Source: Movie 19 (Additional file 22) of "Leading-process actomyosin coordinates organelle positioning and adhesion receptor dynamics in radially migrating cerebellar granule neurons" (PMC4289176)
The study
The authors culture cerebellar granule neurons from 7-day-old C57BL6 mice, film fluorescently labelled organelles and adhesion molecules by spinning disk confocal microscopy, and use drugs acting on myosin II or F-actin to ask what the actomyosin cytoskeleton does in these cells.

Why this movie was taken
It belongs to a set on primary cilia in stationary (non-migrating) neurons, filmed for 5 min before and at intervals up to 60 min after adding blebbistatin, a myosin II inhibitor (50 or 100 µM; the paper's texts differ). Arl13b-Venus (green) labels the primary cilium; H2B-mCherry (red) labels the nucleus. The caption describes two side-by-side planes, before treatment (left) and after 60 min in the drug (right), but the frames seen show one panel without a treatment label, so which condition this is remains unsure. 20 frames, about 16 s apart by the printed clock (hours:minutes:seconds), about 5 min in all. Scale bar 10 µm.

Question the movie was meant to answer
How do the primary cilium's position and movement behave over 5 min in a stationary neuron, and does myosin II inhibition affect them?

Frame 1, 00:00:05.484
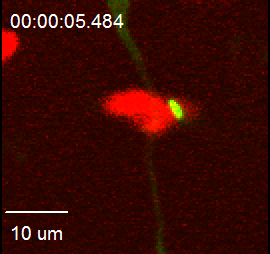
This is a cerebellar granule neuron in culture, and its two thin processes, faintly outlined by Arl13b-Venus, leave opposite sides of the soma and appear continuous across it, with the nucleus straddling their line. Arl13b is a small GTPase of the ciliary membrane, so Venus concentrates in the primary cilium, while the dim neurite and soma signal is probably overexpressed protein outside it. H2B-mCherry marks chromatin and therefore the nucleus, which nearly fills these small somata.

The primary cilium is a single microtubule-based antenna, known in granule cell progenitors for receiving Sonic hedgehog signals. It grows from a basal body, the mother centriole, so its position also reports roughly where the centrosome sits. In other cells, the centrosome is held by microtubules and by actomyosin tension in the cortex. Blebbistatin blocks myosin II force production, testing whether that tension moves or steadies the cilium when the neuron is not migrating.

Here the neuron bears one rod-like cilium, about 3.5 µm long, beside the dense part of an irregular, elongated nucleus roughly 12 µm long. Fainter H2B-mCherry and a Venus haze taper 2–3 µm beyond the cilium, so it lies over or under the thin end of the soma rather than at its tip. It also lies almost 4 µm to the side of the neurite line. One frame cannot show motion, base versus tip, or whether the drug is present.

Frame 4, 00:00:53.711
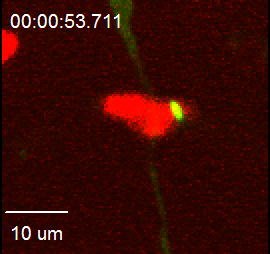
The cilium stays tethered within the same tapered end of the soma while the nucleus beside it shifts and changes shape, so over these 48 s the neuron keeps its centrosome in place without holding the soma rigid. The cilium moves about half a micrometre toward the nucleus and returns, ending within about 0.3 µm of where it began. It tilts a little over 10° and then swings back past its starting lean, more like a wobble than directed travel.

The nuclear body sinks about 0.5 µm toward the lower process, and the lobe there fills out with H2B-mCherry. The nucleus is probably being gently deformed or rolled by cytoskeletal forces, although a small focus change could also bring more chromatin into the optical section. The lower process sways about 0.7 µm far from the soma but hardly at its base, and the soma does not advance along either process, as expected of a stationary neuron. Such small motion does not reveal whether myosin II is active.

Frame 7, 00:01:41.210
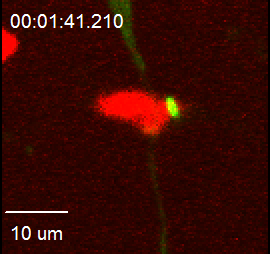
The nucleus begins to slide sideways across the neurite line and the cilium goes with it, so the neuron appears to keep its centrosome mechanically linked to the nucleus, probably through perinuclear microtubules and nuclear-envelope linkers. After holding still for about 16 s, the cilium shifts 0.8–0.9 µm over the next half minute. The nuclear body moves about 1 µm the same way, and the fainter H2B-mCherry tip beyond the cilium withdraws by slightly more. The processes stay where they were near the soma, and the neighbouring nucleus shares only a little of the upward component, so stage drift does not explain the slide. The cilium again tilts more upright and partly swings back, as in a wobble.

The nuclear lobe facing the lower process narrows and loses H2B-mCherry, partly reversing its earlier filling; gentle rolling or focus could both explain this. In the upper process, the brighter Venus-filled stretch reaches closer to the soma, perhaps membrane or cytoplasm redistributing, or the neurite entering focus. The soma makes no advance along its processes, and myosin II's role remains unresolved.

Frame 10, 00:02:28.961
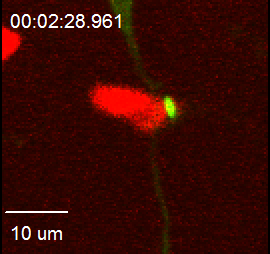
The nucleus tilts as it keeps sliding away from the neurite line, while the cilium follows only partly, so the link between centrosome and nucleus is probably compliant rather than rigid. The nuclear end farthest from the cilium moves about 1 µm sideways and 1.3 µm toward the upper process; the end at the cilium also slides about 0.8 µm the same way, so this is translation with a tilt, not a pivot alone. The neighbouring nucleus hardly moves. The cilium jumps about 0.5 µm and then settles, ending only 0.4 µm nearer the nucleus and about as upright as before.

H2B-mCherry fades from the lobe over the lower process, mostly in the last 16 s, as expected if that lobe rolls out of the optical section or is drawn into the nuclear body. In mouse granule cells, dynein moves the nucleus and kinesin-1 rotates it through Nesprin-2 (PMC11310688). Those motors or actomyosin could act here; these frames cannot separate them.

In the last frame the upper process puts out a short Venus-positive hook toward the cilium, ending about 2 µm from it, and the gap between cilium and neurite line has begun to close. The soma still does not advance along its processes.

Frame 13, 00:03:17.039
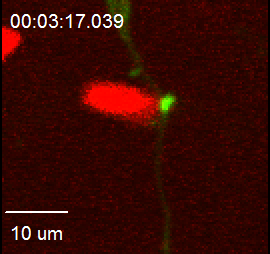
The neuron is now turning its cilium instead of letting it rock back and forth: it swings from leaning one way, through upright, to leaning the other, roughly 50° in 48 s. Its centre moves only about 0.8 µm, part of it drift shared with the neighbouring nucleus. The end nearest the lower process sweeps about 2 µm while the other end moves only about 0.5 µm, so the cilium pivots near its upper end, perhaps about an anchored basal body there. Microtubule motors or cortical tension could supply the turn. The shorter profile may mean an out-of-plane tilt.

The nucleus makes its fastest slide yet: its body moves about 2 µm further from the neurite line, and the H2B-mCherry tip that tapered past the cilium withdraws to within about 1 µm of it. The lobe over the lower process keeps losing signal, consistent with the nucleus drawing in or rolling. At the same time the base of the lower process moves about 1 µm the opposite way, so the neurite line closes on the cilium and the two processes now nearly meet there. The nucleus is leaving the neurite line while the centrosome region joins it.

A short, bright Arl13b-Venus-positive spur appears beside the upper process in the last frame, possibly a new protrusion. The cilium is mobile without advance of the soma along the processes, but the drug condition remains unknown.

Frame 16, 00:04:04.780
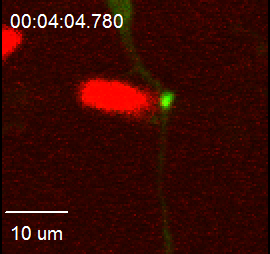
The neuron has stopped turning its cilium while the nucleus goes on slipping away from it, more slowly, so the two are only loosely linked. The cilium keeps the same side lean, standing somewhat more upright, and moves about 0.5 µm toward the upper process. The nuclear body moves about 1 µm further from the neurite line, with the far end leading by about 0.7 µm, and the dense H2B-mCherry signal at the ciliary end retreats by up to 1 µm before partly returning. The neighbouring nucleus hardly shifts. Faint chromatin signal still spans the gap, so the near end may be tapering or rolling out of the section rather than detaching. The neurite has meanwhile closed to about 1 µm from the cilium and bends where it meets it. The centrosome is therefore probably held mainly at the junction of the two processes, perhaps by their microtubules, rather than by the nucleus.

The spur on the upper process loses its bright signal within 16 s but does not vanish: it becomes a broad stub and then a fine thread pointing toward the nucleus. This is a protrusion changing shape, although membrane leaving focus could explain part of the dimming. The cilium's pause alone cannot indicate myosin II inhibition.

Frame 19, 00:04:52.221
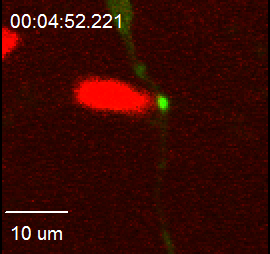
The neuron reverses its cilium's turn, so the earlier swing was one phase of a back-and-forth reorientation, not steady rotation. The cilium keeps its lean for about 16 s, stands nearly upright, then tips the opposite way, roughly 40° in about 30 s. Its centre moves only about 0.7 µm, some of it shared drift. This time the end nearest the upper process sweeps about 1.3 µm while the other end barely moves, the reverse of the first swing. No single end serves as a fixed hinge, so the basal body itself is probably being moved on flexible microtubule or cortical anchorage, although foreshortening of a tilted rod could mislead; its shorter profile may again mean out-of-plane tilt.

The nucleus's far end extends about 0.8 µm further from the neurites, exceeding the neighbouring nucleus's drift, while dense H2B-mCherry at the ciliary end stays nearly in place. With the cilium shifting toward it, the gap narrows, so the nucleus has almost stopped slipping away and a compliant link remains plausible. Its last faint overhang beyond the cilium has gone.

The thread on the upper process lengthens to almost 3 µm, broadens into a flap within 16 s, then gives way to a compact swelling on the shaft. The protrusion is being reshaped or drawn in on a scale of seconds, perhaps by actin remodelling. The soma still does not advance along its processes, and neither motion establishes myosin II's role.

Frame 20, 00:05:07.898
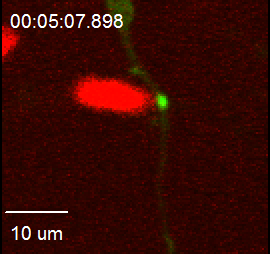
The neuron holds its cilium and nucleus nearly still over this last interval, so the reversed turn has paused. The cilium keeps its new lean and shifts only about 0.2 µm, no more than the neighbouring nucleus, and the gap to the nucleus stays about the same.

The upper process is the active part: its compact Arl13b-Venus swelling gives way within 16 s to a small pointed spur on the side facing the nucleus. The neurite is probably reshaping the same site repeatedly through local actin assembly and retraction, although membrane moving through focus could contribute.

Over the whole 5 min, the cilium pivots back and forth and stays within about 2.5 µm of where it began. The nucleus slides about 5 µm sideways, from straddling the neurite line to lying beside it, and the neurite closes from almost 4 µm away to within about 1 µm of the cilium. The soma has therefore not advanced along its processes, but it has not been still. This shows a mobile but confined centrosome region that a moving nucleus largely leaves behind. Without a known treatment or the paired recording, it cannot show whether myosin II restrains or drives either motion.

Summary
This granule neuron keeps one primary cilium, the Arl13b-Venus rod marking roughly where its centrosome sits, confined while the nucleus slides past it. From 0:05 to 2:29 the cilium wobbles and shifts about 1 µm. By 3:17 it has swung about 50°; it pauses until about 4:20, tips back about 40° by 4:52 and stays nearly still to 5:07. Its net shift is about 2.5 µm, including about 1.2 µm of motion shared with the neighbouring nucleus.

The H2B-mCherry nucleus starts across the neurite line, with a faint tapered end reaching past the cilium, and ends beside that line with its tip at the cilium. Both its ends move the same way by 5–6 µm, fastest from 2:29 to 3:17 (about 2 µm), against under 1 µm sideways for the neighbour. So "stationary" holds only along the processes. The base of the lower process moves nearly 2 µm the opposite way, and the gap between cilium and neurite closes from almost 4 µm to under 1 µm. Microtubules may anchor the centrosome there, with a loose link to the nucleus, but this is inferred. The upper process reshapes a small protrusion from 3:17 onward.

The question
The movie answers partly. It shows that the cilium of a neuron not advancing along its processes is mobile but confined: it averages about 0.3 µm per 16 s, reverses its lean (1:41, 3:17, 5:07) and drifts about 2.5 µm. Its position relative to the nucleus is not fixed, since the nucleus moves further (compare 0:05 and 5:07).

The effect of myosin II inhibition is not answered. Only one unlabelled panel is seen, and the cytoskeleton itself is not labelled. The cilium's steps are as large as in the companion control neuron (about 0.27 µm) and the neuron shown before jasplakinolide (0.30 µm), and larger than after jasplakinolide (0.12 µm). This panel therefore shows no immobilised cilium, but one neuron per condition cannot identify the treatment. The paired recording and vehicle controls over many neurons are needed.

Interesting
1. The nucleus slides sideways off the neurite line at about 1 µm per minute as the neurite closes on the cilium. Granule cell nuclei migrating in another culture average about 13 µm per hour (PMC11310688), so this is a fast, brief move. Microtubule motors may pull the nucleus, or neurite tension may realign the soma. I am sure of the slide, unsure whether the nucleus also rolls. Three-dimensional imaging with membrane and centrin labels, then disruption of nuclear-envelope linkers, would test this.

2. The cilium's profile shortens from about 3.5 to 2.5 µm while its width stays the same. Neurite and neighbouring signals also dim, but dimming alone should narrow the rod too, so out-of-plane tilt is likelier. Disassembly in 5 min seems less likely, though differentiating granule cells do lose their cilia (PMC11320830). My confidence is low. Z-stacks with basal body and axoneme markers would separate these.

3. The cilium swings first about its upper end, then about its lower one, so no one end is a fixed hinge. The basal body may be moving, or foreshortening may mislead. A centriole label would decide.

4. A Venus-positive spur on the upper process appears by 3:17, thins to a thread, broadens into a flap, becomes a swelling, then a small spur by 5:07. This could be a site of repeated actin protrusion, perhaps a nascent branch. I am confident that the signal persists there, but not of its cause. Live F-actin imaging and Arp2/3 inhibition would test it.

